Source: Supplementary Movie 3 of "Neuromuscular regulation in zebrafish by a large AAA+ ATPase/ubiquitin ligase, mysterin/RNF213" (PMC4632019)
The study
Mysterin is a very large protein with AAA+ ATPase and RING finger ubiquitin ligase domains, known as a risk factor for moyamoya disease. The authors inject antisense morpholinos (MO) that block splicing of the zebrafish orthologue mysterin-α into early embryos, and ask what the protein does outside blood vessels.

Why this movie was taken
It is one of three films of the touch-evoked motor test, made with control MO, a low dose (1.7 ng) or a high dose (5.1 ng) of mysterin-α MO. This one is the high dose. The chorion was removed by hand at 1 day, and the animal was filmed at 60 hours post-fertilization while given a tactile stimulus. Single greyscale view with no fluorescent marker; the dark pointed object is not described in the paper, but is presumably the tool used to touch the animal. Frame rate, real duration and scale are not stated, and no clock or scale bar is visible in the frames checked.

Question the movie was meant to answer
How does the animal move, if at all, before and after it is touched?

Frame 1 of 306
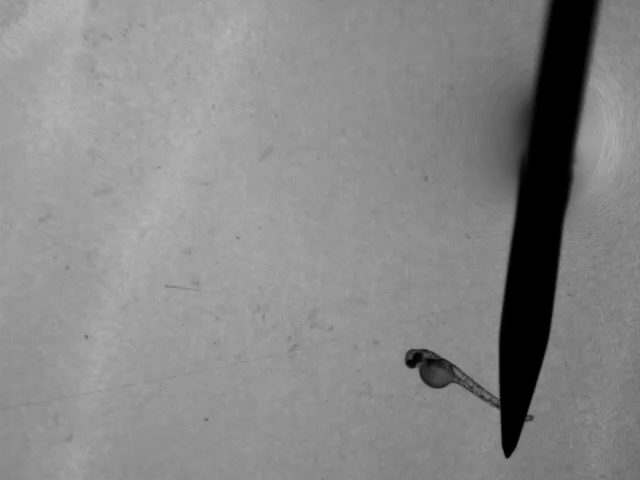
The system is the embryo's touch-escape circuit and the muscle it drives. In zebrafish of this age, touch on the tail normally excites Rohon-Beard sensory neurons in the spinal cord, and touch on the head excites trigeminal neurons. Their signal reaches hindbrain reticulospinal cells and spinal interneurons, then motor neurons that release acetylcholine onto the segmented trunk muscle. A healthy animal at 60 hours bends sharply within milliseconds, then swims off on alternating left-right contractions. The experiment asks whether this chain still works when splicing of mysterin-α is strongly blocked. A failure could lie in skin sensation, central wiring, motor axons, synapses or the muscle itself, and behaviour alone cannot say which.

The embryo now lies in profile, with no sharp bend in the visible trunk. It has a pigmented eye and trunk pigment, so development has progressed, but its head still curves down over a large, rounded yolk and its trunk looks thin. That suggests delayed or abnormal growth, perhaps with poor muscle, although general toxicity of a high morpholino dose could look similar. The probe crosses the tail and hides part of it, with the tip emerging beyond; this overhead view cannot prove contact, and one frame cannot show whether the animal is moving.

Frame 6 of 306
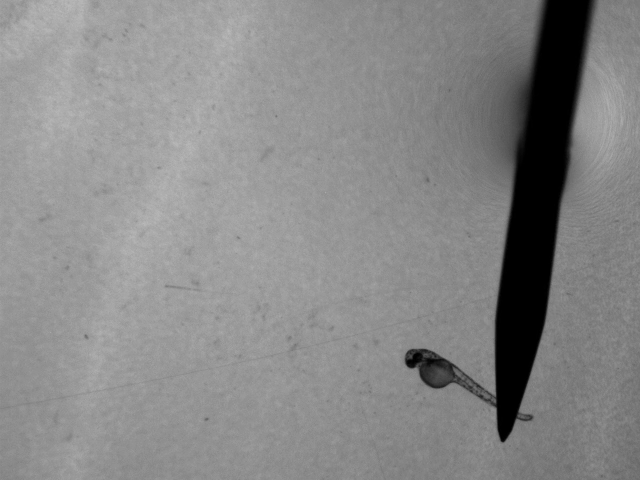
The embryo's trunk muscle produces no visible contraction here: the head, yolk and exposed trunk keep the same position and posture in every frame while the probe draws back a little across the tail. More of the tail comes into view because the probe uncovers it, not because the tail bends. The newly exposed end lies at a slight angle to the trunk, probably a fixed curve in its growth or posture, since it does not change.

This stillness does not yet show that the escape circuit has failed. The tail is not dragged or pushed as the probe slides past, so the probe may be passing above it, or touching too lightly to fire the Rohon-Beard neurons. Wild-type embryos at this age have largely outgrown early spontaneous coiling and often rest between stimuli, so a quiet animal is not in itself abnormal. The informative moment will be a touch that visibly displaces the body.

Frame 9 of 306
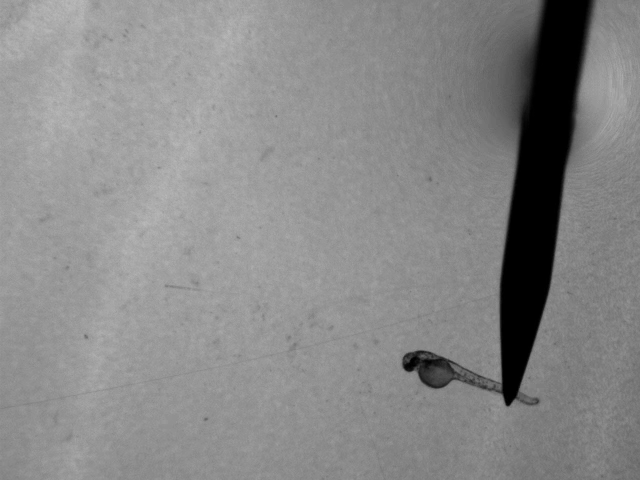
The embryo is now being moved by the probe, with no clear sign of a muscle-driven escape. The tail barely shifts at first, then swings toward the dorsal side as the probe withdraws in that direction. The head tips the opposite way, so the body pivots around the heavy yolk mostly as one piece, with perhaps slight passive flexing of the trunk. The tail stays with the probe rather than whipping away from it.

The direction also argues against an escape bend: trunk muscle normally bends a fish left or right, which in this profile view would be largely toward or away from the viewer and should foreshorten the trunk, but it does not visibly shorten.

This displacement makes contact very likely, updating the earlier doubt about whether the probe reached the tail. Rohon-Beard endings in the tail skin have probably been deformed, but whether they fired is unknown. A delayed or weak response remains possible.

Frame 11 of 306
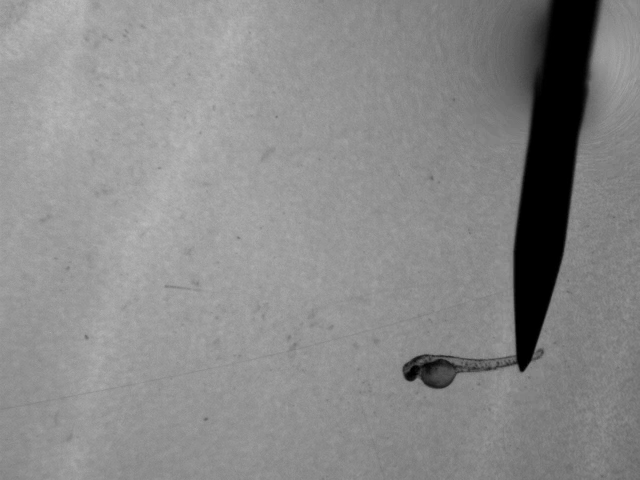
The embryo is still being moved passively: the tail is carried farther toward the dorsal side with the withdrawing probe, while the head tips ventrally and the yolk, acting as a pivot, shifts only slightly toward the probe. The trunk goes from nearly straight to gently concave along the back, as expected if a soft body is pulled near one end and held back by its heavy yolk. No rapid left-right bend or clear shortening of the profile appears.

The tail end beyond the probe now turns more dorsally relative to the trunk, so the fixed curve I suggested earlier is at most part of its shape. The probe's hold or slight rolling of the body probably explains this, though a weak local contraction is possible.

Such displacement should stretch the tail skin strongly enough to excite working Rohon-Beard endings. The missing escape bend therefore raises suspicion of a motor or sensory defect, but contact is continuing and a response could follow release.

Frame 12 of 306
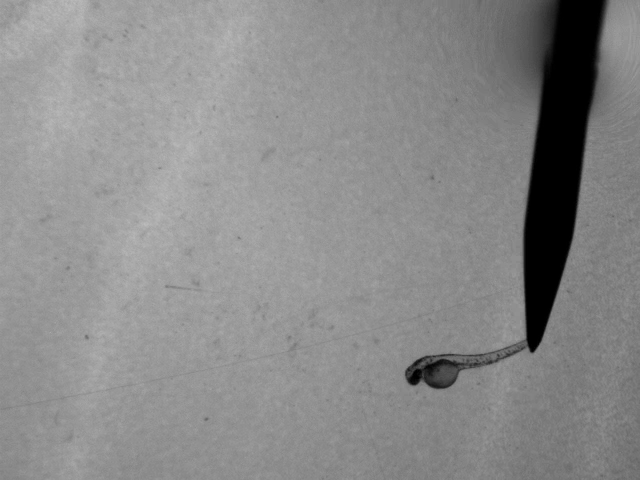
The embryo's trunk is still bending passively, and the dorsal concavity deepens as the probe carries the tail farther toward the dorsal side. The head tips a little more ventrally and the yolk shifts only slightly, so the heavy front of the body still acts as the anchor. The curve is smooth, as expected of a flexible rod loaded near one end. That rod is probably mainly the notochord, whose fluid-filled cells and tight sheath resist bending even when the muscle is inactive.

More trunk is exposed ahead of the probe and the tail end is now hidden, so the probe is probably slipping toward the tail tip. The missing tip is therefore not evidence of a contraction, although a small local twitch there would be concealed. No escape bend appears in the visible trunk despite continued pulling. On release, a bent notochord could spring back by itself, so simple straightening would not show that the muscle had responded.

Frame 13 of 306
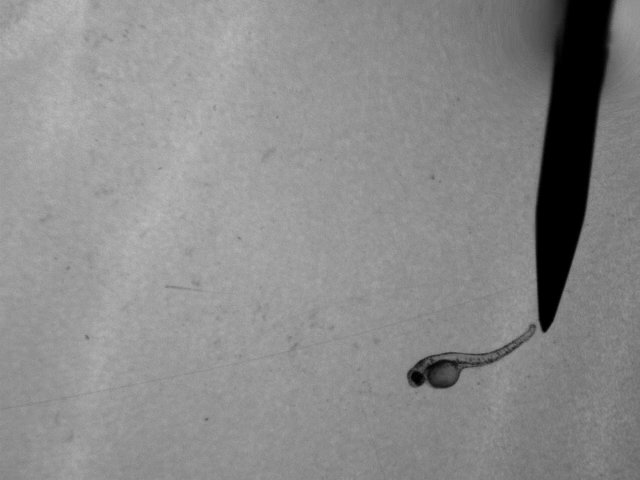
The embryo's tail is slipping free of the probe, still without a recognizable escape. The whole tail end is now exposed beside the probe with a narrow gap between them, and it lies farther dorsally than before, so the last of the pull, or water drawn along by the probe, probably carried it there. The yolk and head shift slightly the same way. The eye stands out more clearly, perhaps because the body rolled a little, although less motion blur could do the same.

The trunk keeps its dorsal concavity and the tail tip hooks further dorsally. The notochord has not visibly sprung back, but one frame may be too soon to see recoil. A weak contraction of the tail muscle could contribute to the hook, though the tail's movement follows the probe's withdrawal, which favours a passive cause. With the tail apparently released, any later bending that the probe cannot explain would be better evidence of muscle activity.

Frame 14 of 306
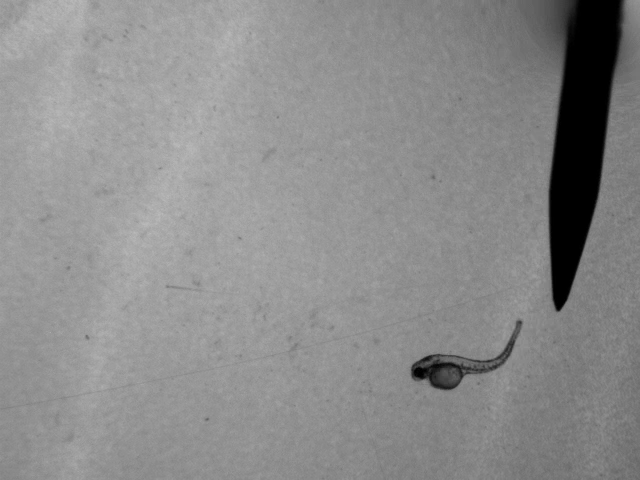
The embryo's tail now appears to bend under its own power, the first good sign that some trunk muscle contracts. As the probe moves clear and the gap widens, the tail curls more steeply toward the dorsal side and its tip moves headward, away from the probe. The middle of the trunk shifts ventrally and the head lifts slightly, so both ends bend toward the same side. Recoil of the notochord should have straightened the trunk, and water following the probe should have drawn the tail after it. An eddy or body roll could still contribute.

A dorsal-looking curve may be a sideways bend seen in a partly rolled body. If active, some motor output and contractile muscle remain, probably driven by touch, though local or spontaneous activity is possible. The hook in the previous frame, which I favoured as passive, may have been its start. The yolk barely shifts, so this bend has not yet become swimming.

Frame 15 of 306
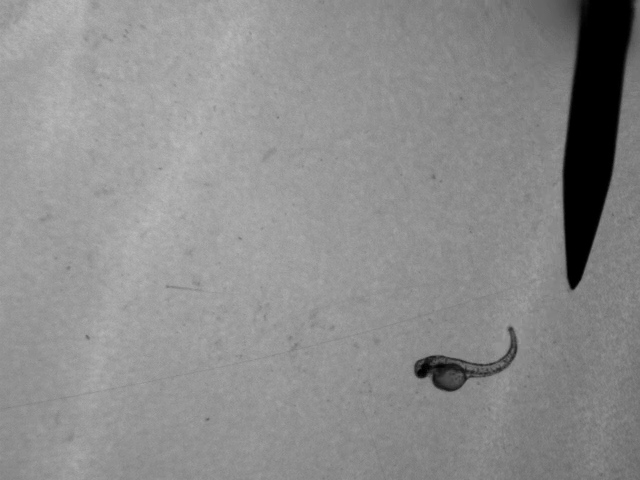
The embryo's trunk muscle is almost certainly contracting: the tail keeps curling after release, and its tip moves headward and away from the retreating probe. The bend has spread from a steep hook into a smooth arc through the tail and rear trunk. Neither notochord recoil nor water drawn after the probe readily explains this, so the active reading from the last frame is strengthened.

The head and yolk edge slightly toward the tail, as expected when contraction draws the two ends of a free body together. The dark eye region also changes shape, perhaps because the second eye is coming into view as the body rolls. That would fit an ordinary one-sided contraction of the myotomes, seen obliquely and so looking dorsal.

Some motor neurons, synapses and contractile fibres therefore probably still work, and the timing suggests touch triggered them. The bend remains shallower than a full escape C-bend, and no opposite stroke or propulsion has followed yet.

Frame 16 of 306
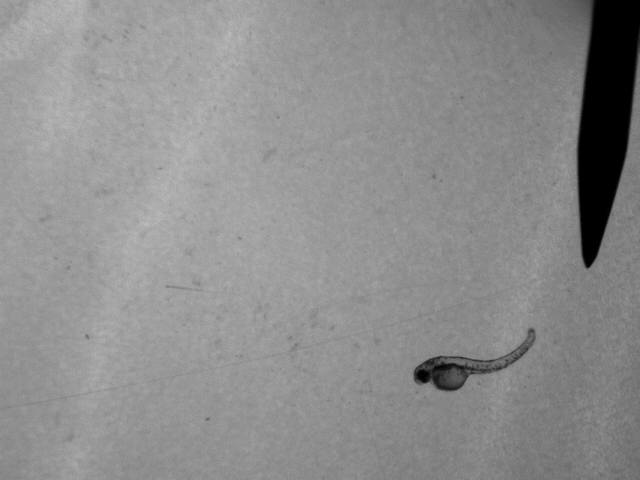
The embryo's tail contraction is now giving way. The steep arc opens into a shallow curve, and the tail tip swings back caudally, away from the head, while the head tips ventrally again and the yolk hardly moves. Myotomes on the bent side are probably relaxing as motor drive ends and calcium returns to the sarcoplasmic reticulum, letting the notochord straighten the body. Early contraction on the opposite side could also help, and one frame cannot separate the two. The probe is too far off to be pulling the tail.

The eye looks like a single round disc again, consistent with the body rolling back toward profile and with the earlier bend being partly sideways.

A bend that rises and falls within a few frames fits a brief muscle twitch, so contraction and relaxation both probably survive the knockdown. The tail has not crossed the midline into an opposite bend, and the embryo has gained no distance, so alternating swimming is still not evident.

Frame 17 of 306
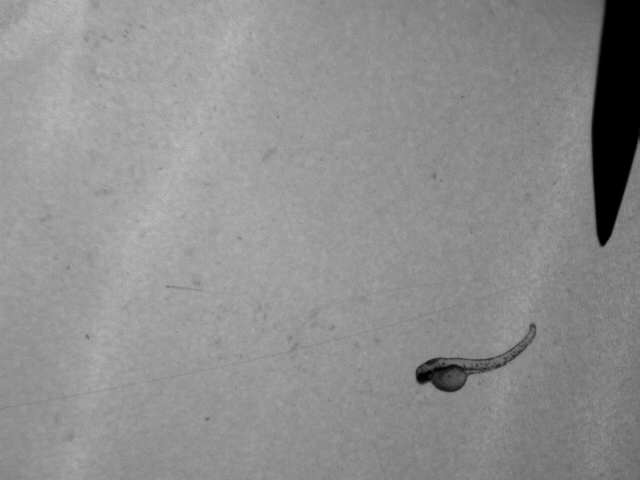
The embryo's body rolls about its long axis while the tail stops relaxing. The eye is no longer a clean round disc: the dark eye tissue sits at the front edge of the head and stretches back toward the yolk, and the pigment spots along the trunk are rearranged, as if we now see more of its back. The return toward profile that I inferred in the last frame was therefore brief at most.

The tail keeps its shallow arc, with its tip only slightly more dorsal, and the body does not shorten. Some myotomes may still hold tension, or a weak second contraction may be turning the trunk. Water drag on the unwinding tail or the heavy yolk settling could roll the body just as well, and the retreating probe is too far away to touch it.

Rolling with so little bending makes the eye a poor gauge of contraction. No opposite stroke or forward travel has appeared, so the response still looks like a brief twitch.

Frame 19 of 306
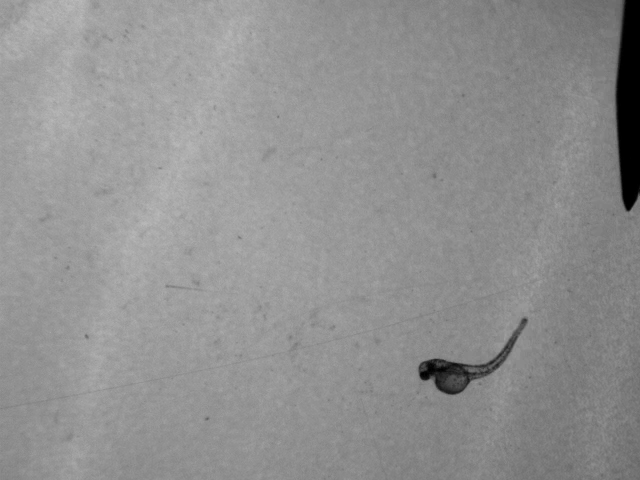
The embryo's trunk muscle is probably contracting a second time, so my reading of a single brief twitch now looks too simple. The tail holds its shallow arc for one frame while the body rolls and the eye looks rounder. The trunk then bends more sharply just behind the yolk: the tail tip swings dorsally and headward, and the head and yolk edge toward the tail. The probe is far away and still retreating, and notochord recoil would straighten the body, so muscle is the best explanation, although rolling may exaggerate the curve.

The rear tail stays fairly straight while the bend sits farther forward than the first hook, suggesting that myotomes near the yolk now contribute most. Motor drive therefore probably outlasts contact. The bend appears on the same side as before, with no clear opposite stroke, so this looks like repeated one-sided activity, though the roll makes left and right uncertain. The embryo has still not travelled.

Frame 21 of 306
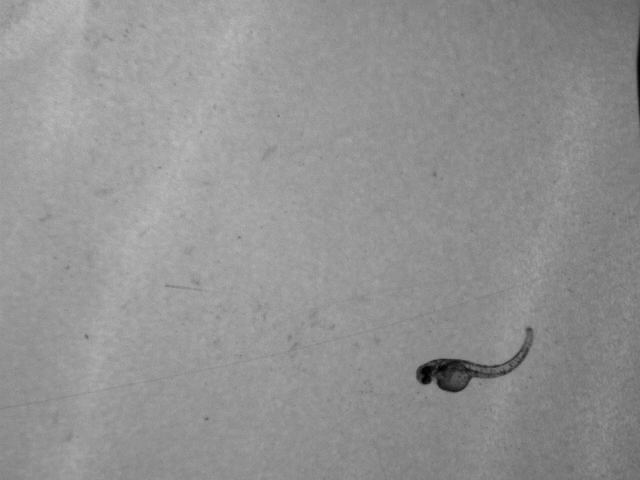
The embryo's trunk muscle completes a second contraction and begins to release it, which supports the second-burst reading. The bend behind the yolk tightens until the tail stands almost at right angles to the body, with the head drawn slightly tailward. One frame later the tail swings back caudally and the head moves forward again. The probe is almost out of view, so motor output outlasts contact.

The front trunk straightens first while the rear tail stays curved, its tip pointing dorsally. Water drag on a tail being swung back could cause this lag, but a contraction passing from front to rear myotomes, as in normal swimming, would look similar. At the peak, two dark patches in the head are probably both eyes, again suggesting a sideways bend in a rolled body.

Myotomes can therefore probably contract, relax and contract again. Still, the tail has not crossed to the other side and the yolk has barely moved, so the activity is not yet producing propulsion.

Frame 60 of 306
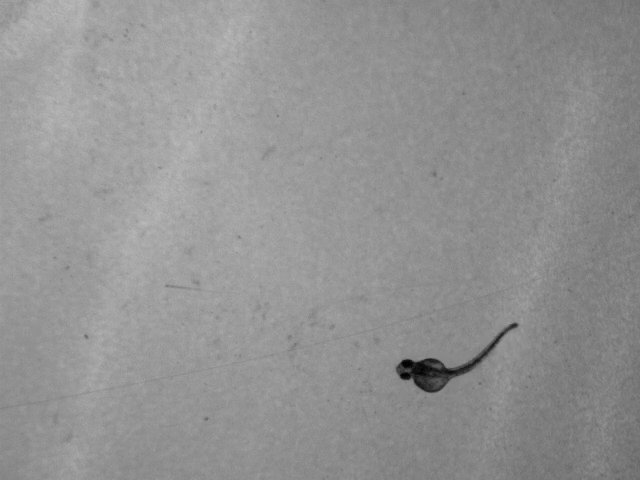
The embryo's trunk circuit now runs a steady rhythm without further touch. The trunk bends toward its right side eight more times, at about frames 25, 30, 35, 40, 45, 50, 55 and 60. The first two contractions were also five frames apart, so they were probably the opening beats of the same bout rather than isolated twitches.

The body rolls from profile to back-up, with an eye now visible on each side of the head, so the current bend is clearly lateral. The rolling also rocks back and forth once per beat, as expected if side-to-side contractions act on a body that is still partly tipped over.

Between right bends the front trunk straightens or curves slightly the other way, while the tail hardly crosses the midline. Left myotomes may contract more weakly, or their strokes may point largely toward the viewer while the animal lies on its side; the projection cannot separate these.

The yolk and head creep forward by only about a seventh of a body length in eight beats, so propulsion is weak.

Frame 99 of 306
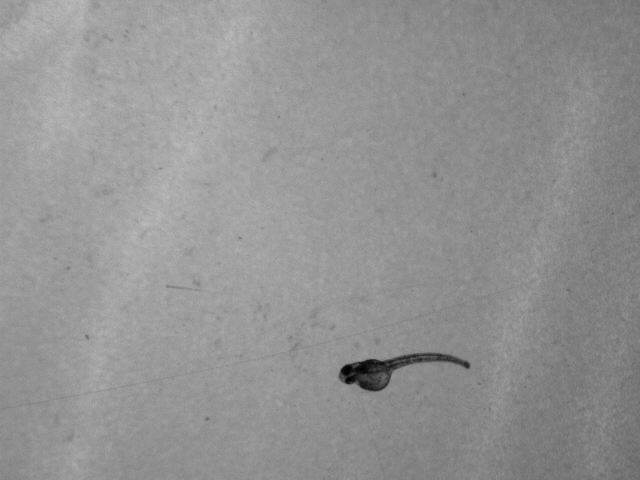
The embryo now swims, weakly, with its trunk muscle clearly contracting on both sides in turn. The rhythm stays at one right bend every five frames, seven in this interval. The change is on the left: from about frame 64 the tail crosses the midline in nearly every cycle and the left strokes deepen steadily. The spinal circuits that excite one side while inhibiting the other therefore probably work. Because the beat does not change as left strokes emerge, the earlier one-sidedness looks less like missing alternation and more like weak or poorly visible left strokes in a tipped body.

At each change of side the front trunk reverses first while the tail tip still hooks the old way, and the rear bend trails by about one frame, a fifth of a cycle. That fits a head-to-tail wave of myotome contraction, though water drag would add to the lag.

The embryo advances about 0.4 body length, mostly in the later part, so propulsion grows as the strokes become more symmetric. Left bends are still shallower than right ones.

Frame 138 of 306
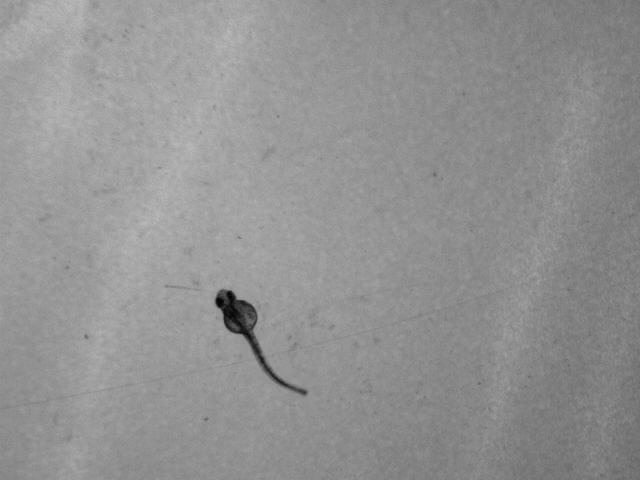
The embryo keeps swimming and is now turning, so the spinal circuit holds its left-right rhythm long after the touch. The trunk completes nearly eight right-left cycles without a skipped beat, still five frames each. In every cycle the trunk passes through an S, with the front bending the new way while the rear keeps the old curve about one frame longer. Because this recurs so regularly, a head-to-tail wave of myotome contraction is better supported, though drag on the tail still adds to it.

The embryo advances about one body length, roughly 2.5 times the previous gain over the same number of frames. Since the beat rate has not risen, each cycle now pushes it farther. Left strokes deepen through the interval, and the body is more often back-up, which probably directs more of the force into forward thrust.

The right bends remain deeper and the heading swings right, as expected if right-side drive is stronger; body roll and the heavy yolk could also contribute. Thrust is still poor: the control larva in its own film travels about 0.4 body length per beat, against about 0.13 here.

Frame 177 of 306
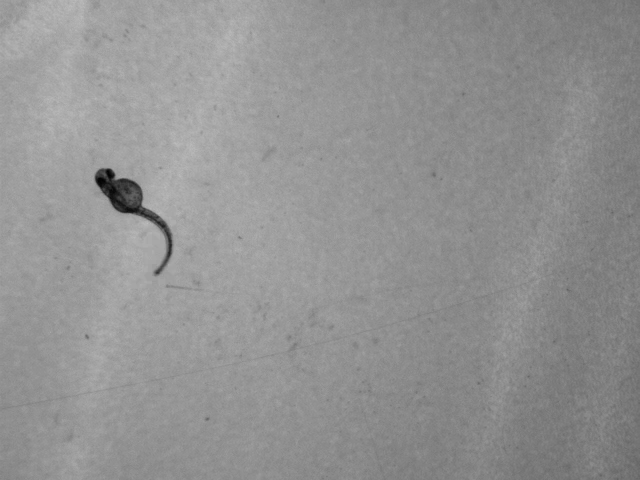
The embryo's spinal circuit keeps driving swimming at an almost steady pace, with no stop or long glide that would suggest motor drive or contraction is failing. The animal covers about 1.1 body lengths, slightly more than in the previous interval. It makes about seven full right-left cycles, now about 5.3 frames each instead of five. The beat is thus a little slower while the distance per beat rises to about 0.15 body length, so the strokes are at least as effective as before.

Left bends are now about as deep as right ones and the path curves right only gently, so the stronger right-side drive I suggested earlier was at most temporary. Motor output and contractile strength therefore look fairly balanced.

The head yaws widely against each tail bend, probably because a short, thin trunk is pushing a heavy yolk. Some muscle work thus turns the body instead of advancing it. Sustained swimming argues against paralysis, but does not exclude weaker fibres or fewer motor connections.

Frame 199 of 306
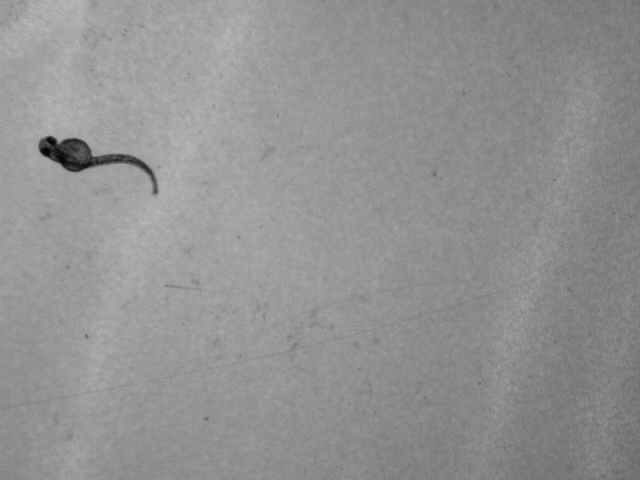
The embryo's spinal circuit is still driving regular swimming, but the beat is slowing a little. The trunk makes about four full cycles in this interval, each about 5.5 frames, compared with five frames early in the bout. In each S-shape the front trunk already curves to the new side while the tail tip still hooks the old way, again as expected of a travelling wave of myotome contraction plus water drag.

The body advances a little under half its length, less per frame and less per beat than before. Weaker force, lost coordination with the yaw of the heavy front end, or swimming partly upward or downward could explain this. It is not clear evidence of fatigue, since both sides still bend deeply.

Left bends of the tail are now somewhat deeper than right ones, and the heading turns left, reversing the earlier rightward drift. The match between the deeper side and the turn suggests that uneven left-right drive steers the animal, and its reversal argues against a fixed one-sided muscle defect.

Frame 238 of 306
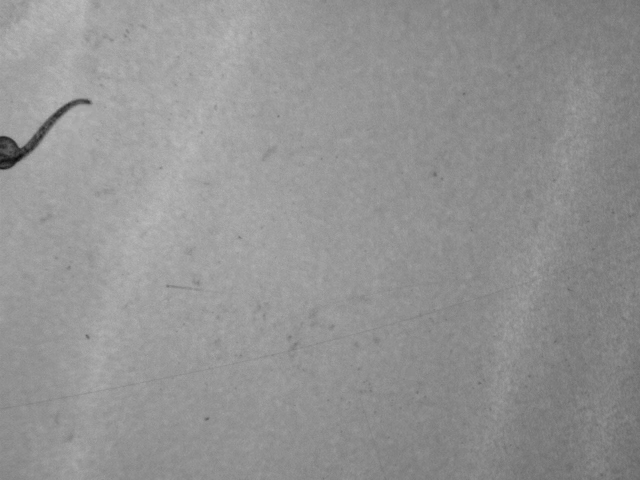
The embryo's swimming rhythm falters and then recovers. Regular beats continue to about frame 207, then the next right bend is shallow and is followed by one of the deepest left bends so far, near frame 215, with the head yawed hard to the left. One slow cycle follows: the tail swings right, passes through a shallow left curve near frame 223, and reaches a deep right bend only at about frame 227. Right bends of the tail are seven to eight frames apart here instead of five to six.

The yolk almost stalls through this slow cycle and moves on faster once full left and right strokes return after frame 227. Progress therefore follows the strength and rate of alternating strokes. The whole interval gains only about half a body length, roughly the previous gain over nearly twice as many frames.

Why the beat slips is uncertain. Motor drive may have dipped, or the head, now leaving the view, may have met an unseen obstacle such as the dish wall. Fatigue alone is a poor explanation, since deep bends on both sides and forward progress return.

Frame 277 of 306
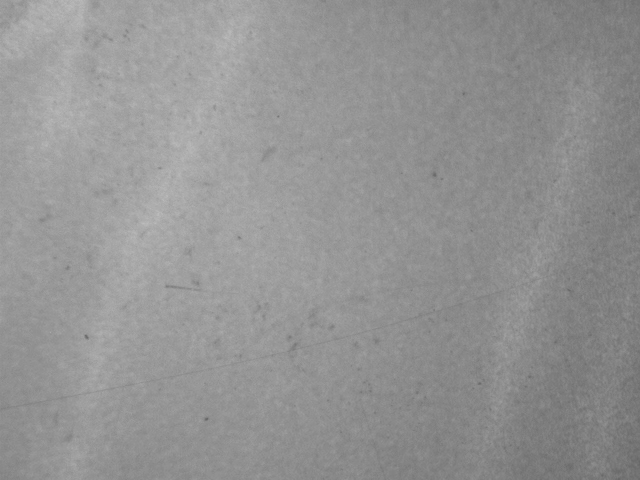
The embryo swims out of view, so its spinal circuit and trunk muscle were still working long after the single touch. As the head and then the yolk leave, the visible trunk keeps alternating: right bends come at about frames 240, 246, 252 and 258, with clear left bends between and after them. The beat is back to a regular cycle of about six frames, slower than the five frames early in the bout but recovered from the slow cycle before.

The right bend near frame 258 curls until the tail tip points headward, one of the deepest in the rear trunk so far. Strong shortening of rear myotomes is therefore still possible, which argues further against simple exhaustion, although drag on the tip and a turn of the hidden front body may add to the curl.

The last of the tail slips away after frame 266 and does not return by the current frame, so later swimming or stopping cannot be judged. The touch response of this high-dose animal is thus long-lasting, even though each beat carries it only a short way.

